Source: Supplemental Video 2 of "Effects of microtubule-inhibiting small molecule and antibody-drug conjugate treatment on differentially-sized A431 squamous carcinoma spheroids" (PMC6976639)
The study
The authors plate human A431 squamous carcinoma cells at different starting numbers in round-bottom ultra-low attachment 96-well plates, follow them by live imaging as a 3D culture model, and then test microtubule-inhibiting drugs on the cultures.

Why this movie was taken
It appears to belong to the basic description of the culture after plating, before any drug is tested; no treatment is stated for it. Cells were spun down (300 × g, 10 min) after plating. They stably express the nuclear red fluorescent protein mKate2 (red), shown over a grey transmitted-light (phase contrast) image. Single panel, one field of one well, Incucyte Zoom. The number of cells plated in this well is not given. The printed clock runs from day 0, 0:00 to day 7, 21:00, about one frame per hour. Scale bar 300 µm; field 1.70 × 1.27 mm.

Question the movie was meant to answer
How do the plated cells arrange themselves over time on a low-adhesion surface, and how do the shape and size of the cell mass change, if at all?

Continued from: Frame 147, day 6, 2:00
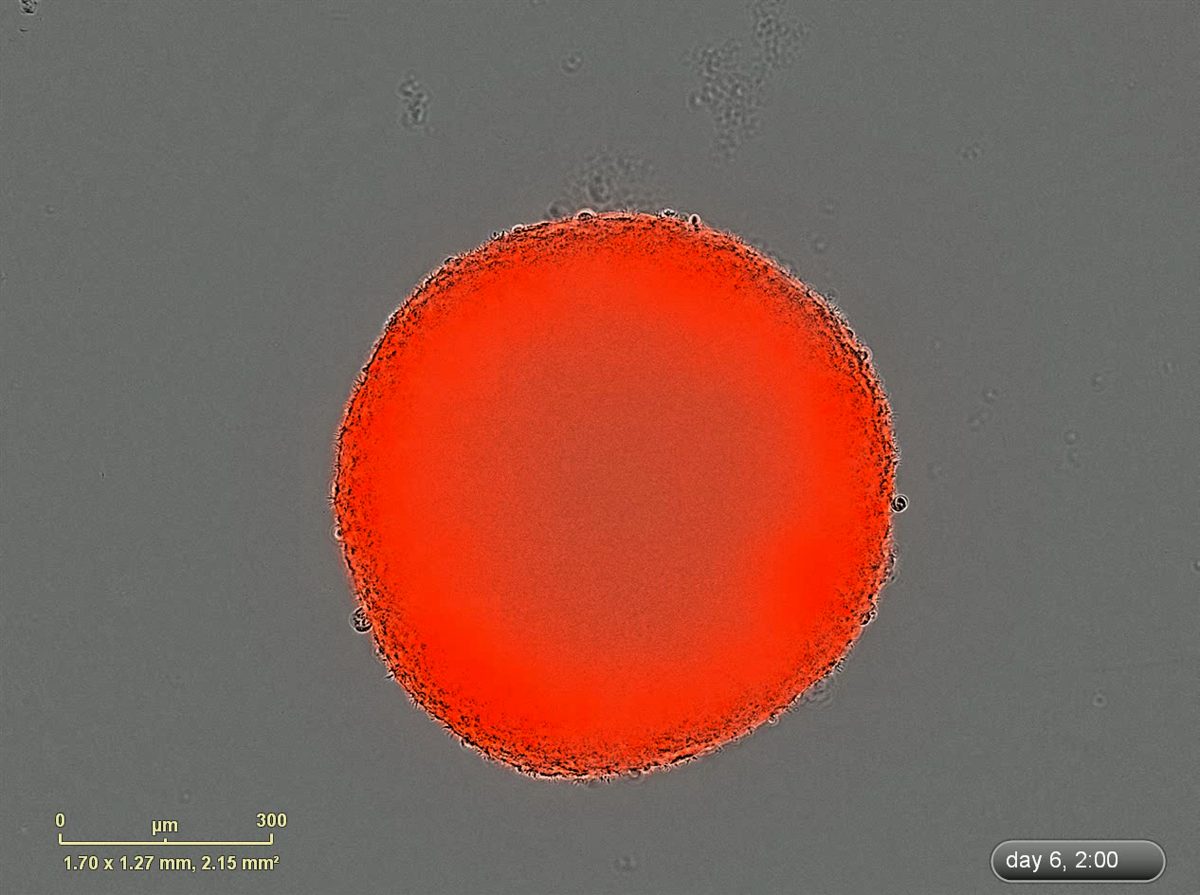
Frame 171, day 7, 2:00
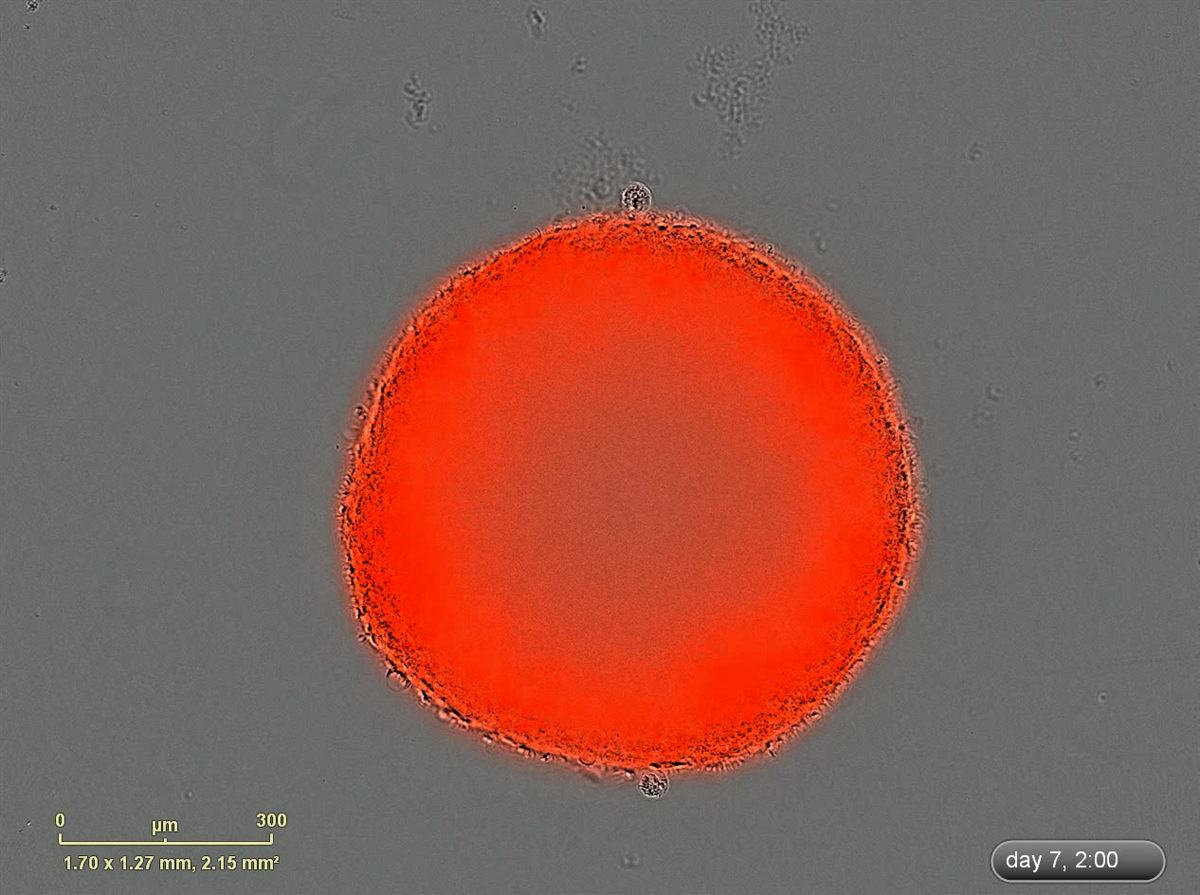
The A431 spheroid turns slowly on the well floor while keeping its layering. From about day 6, 13:00 to day 7, 2:00 the brighter sector of the mKate2 shell and a slightly flattened stretch of rim shift together by roughly 30°, a few degrees each hour, while debris on the floor stays put. Joint movement favours a cohesive body rotating about its vertical axis over cells rearranging within it. Weak attachment to the surface would permit this. A drift spread over half a day fits gentle flow in the medium, or pulling by surface cells, better than a single knock to the plate, but neither driver is visible.

Its diameter goes from about 0.795 to 0.805 mm, so growth continues but is marginal over this day. The reporter-poor core keeps its width of roughly 0.45 mm and grows paler still, consistent with continued starvation or death inside.

Two granular bodies about 40 µm across sit on opposite sides at the end without clear mKate2 signal. One resembles the clump already clinging to the rim; the other appears only at day 7, 1:00. They are probably dying cells or small clusters, suggesting some surface loss, though detachment is not seen.

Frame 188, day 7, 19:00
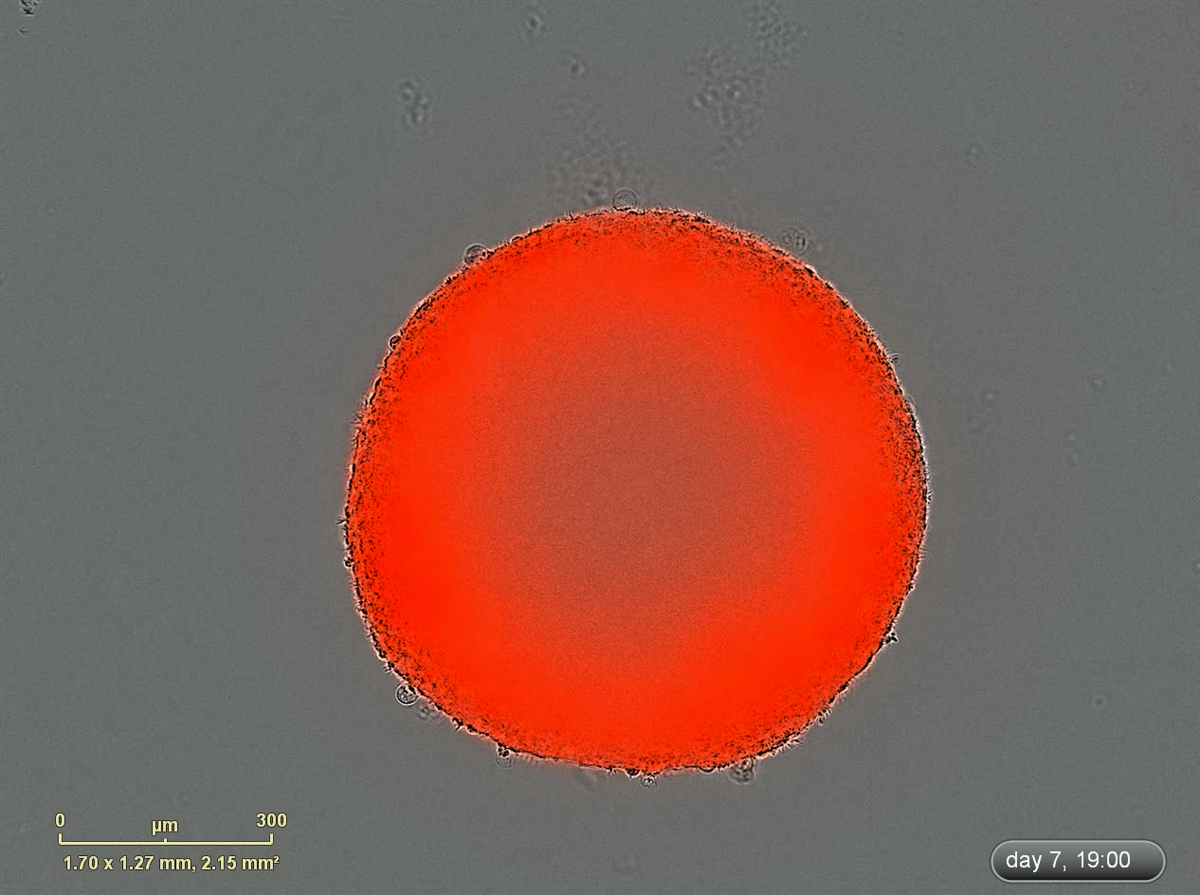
The A431 spheroid keeps its layering and its slow growth while loosely held material on its surface turns over. Its mean diameter goes from about 0.805 to 0.81 mm, so division in the outer shell probably stays just ahead of cell loss, though height is unseen. The reporter-poor core keeps its width of roughly 0.45 mm and its graded edge; its mKate2 signal shows no recovery and sinks slightly further.

One of the two large granular bodies is gone by 3:00, having been present for only two hourly images, and is still absent with the rim sharp at 4:00, so focus does not explain its loss. It probably detached or broke up, unseen between images. Other round bodies, one smooth and pale and one granular, appear near that side from midday onward. The second granular body creeps about 100 µm along the rim over the interval with little matching shift in the shell pattern. That suggests weakly attached, probably dying material sliding over cohesive tissue, though a slight turn may contribute.

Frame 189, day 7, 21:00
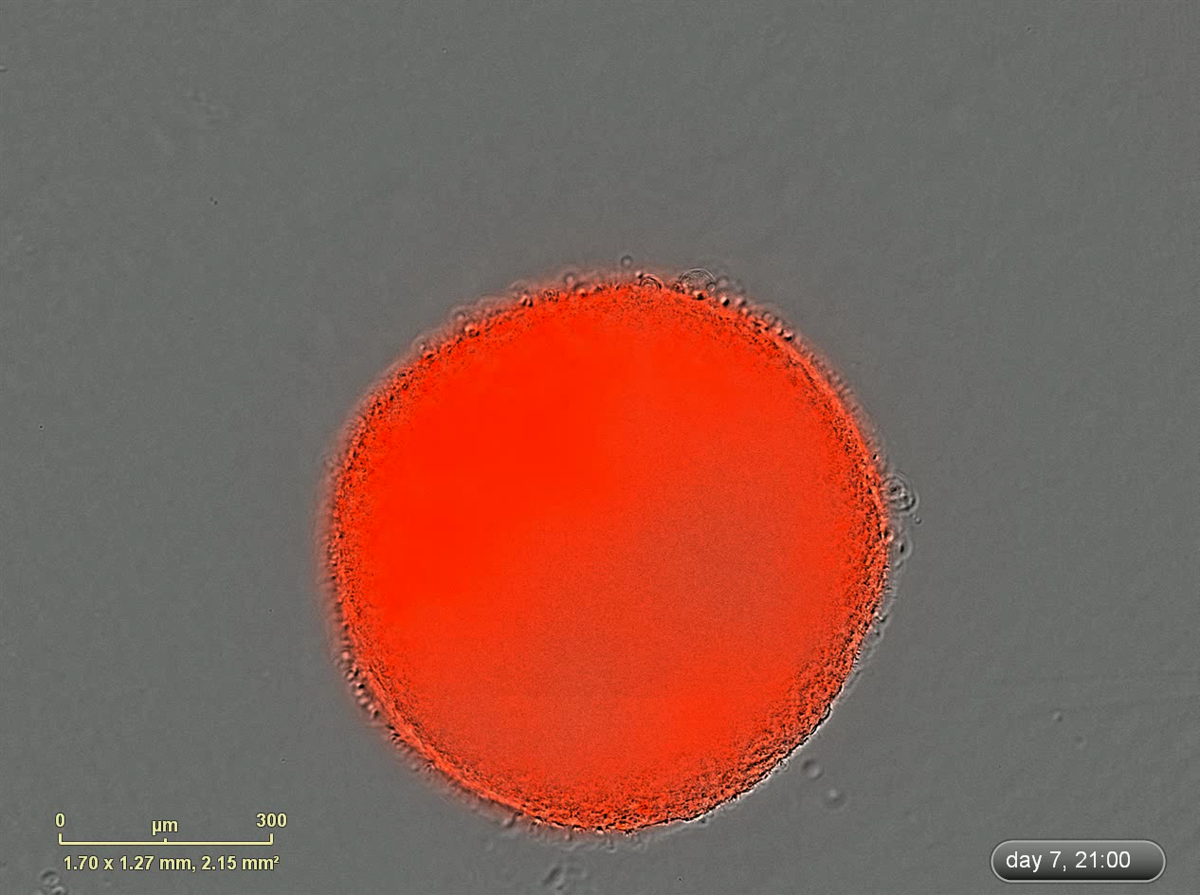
The A431 spheroid has probably tipped or rolled within these two hours. The neat pale core has given way to an off-centre, fainter patch beside a broad, bright mKate2 sector, and the rim is blurred on the bright side and sharp opposite, which fits a tilt. It also sits about 90 µm from its previous place in the field, and the debris beside it is gone. Much of that offset may be the plate being moved and put back: in the companion movie on the same clock, floor marks and a far smaller spheroid shift in a similar direction across the same gap. Handling is thus a likelier cause of the tipping than cell migration.

Starved or dead cells could hardly restore this much reporter so quickly; more likely, labelled shell now overlies the core. Tipping a symmetric body would change little, so my picture of an evenly enclosed core was too simple: the shell is probably uneven or the spheroid flattened.

It remains cohesive and near-circular at about 0.78-0.80 mm, and the slight difference need not mean shrinkage. Round bodies still cling to the rim, so surface loss remains plausible.

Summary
A431 cells with little to grip but each other build a spheroid in two phases: rapid gathering and compaction, then slow growth. At day 0, 0:00 they form a loose deposit wider than the field. By 4:00 neighbours have drawn into strings, closed most gaps and formed a disc about 1 mm across. It tightens to 0.77 mm by 10:00 and about 0.70 mm by roughly 18 h, too fast for growth or death to be the main cause. E-cadherin adhesion and actomyosin tension probably drive this, helped by the curved floor; in mammary cell lines, blocking E-cadherin prevented spheroid formation [PMC6361217].

The spheroid then holds its size until day 1, 10:00 and widens to 0.73 mm by day 2, 10:00 and 0.76 mm a day later. From day 4 it slows to about 0.01 mm a day but does not stop, reaching 0.81 mm at day 7, 19:00. Division probably slightly exceeds loss. From about day 3, 0:00 its centre gives less mKate2 signal than its shell, probably because inner cells are starved or dying. It turns slowly as one body on days 3 and 6, swings back a little on day 5 and probably tips at the end, while staying cohesive.

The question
The cells gather into a single main aggregate, which compacts and becomes nearly circular within a day, then enlarges slowly without losing cohesion. The movie answers this clearly for arrangement, outline and width. Day 0, 0:00, 4:00 and 10:00 show assembly and compaction; day 1, 10:00 shows the plateau; day 2, 10:00, day 5, 9:00 and day 7, 19:00 show slow widening. The wide glow at day 6, 1:00 is defocus, not growth.

It answers only partly for true size and shape, because height is unseen and the deposit initially exceeds the field. Growing in proportion from 0.70 to 0.81 mm would mean roughly 55-60% more volume. A companion movie on the same clock starts with far fewer cells and widens from about 0.17 to 0.49 mm between day 1, 10:00 and day 7, 19:00, roughly 25-fold in volume if round. Slow growth here therefore probably reflects the large size of this spheroid, not cells unable to divide, though two wells cannot give a rule for plated number.

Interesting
1. Inner cells lose mKate2 signal relative to the shell, forming a pale core about 0.4-0.5 mm wide whose width stays nearly stable from day 4 to day 7, 19:00 while it keeps fading. The small companion spheroid shows a paler centre only on day 7, above about 0.44 mm across, so size matters more than time in culture. Poor supply is likely, fairly confidently; death versus slowed reporter production or maturation is unresolved. Sections stained for pimonidazole (hypoxia), cleaved caspase-3 and Ki-67 would separate these, as would altered oxygen.

2. Gaps open in the marginal sheet before the mass closes (day 0, 0:00-4:00). Cells may contract locally into clusters that then merge. I am moderately sure of tension, less of its molecules. Minute-scale imaging with E-cadherin-blocking antibody or a myosin II inhibitor would test it; omitting the spin would test settling.

3. At day 7, 21:00 the core appears as an off-centre patch beside a brighter sector. The spheroid has probably tipped when the plate was handled, revealing a flattened body or uneven shell, perhaps from unequal supply above and below. My confidence is low to moderate. Light-sheet imaging of a cleared spheroid, with top and bottom marked, would test this.

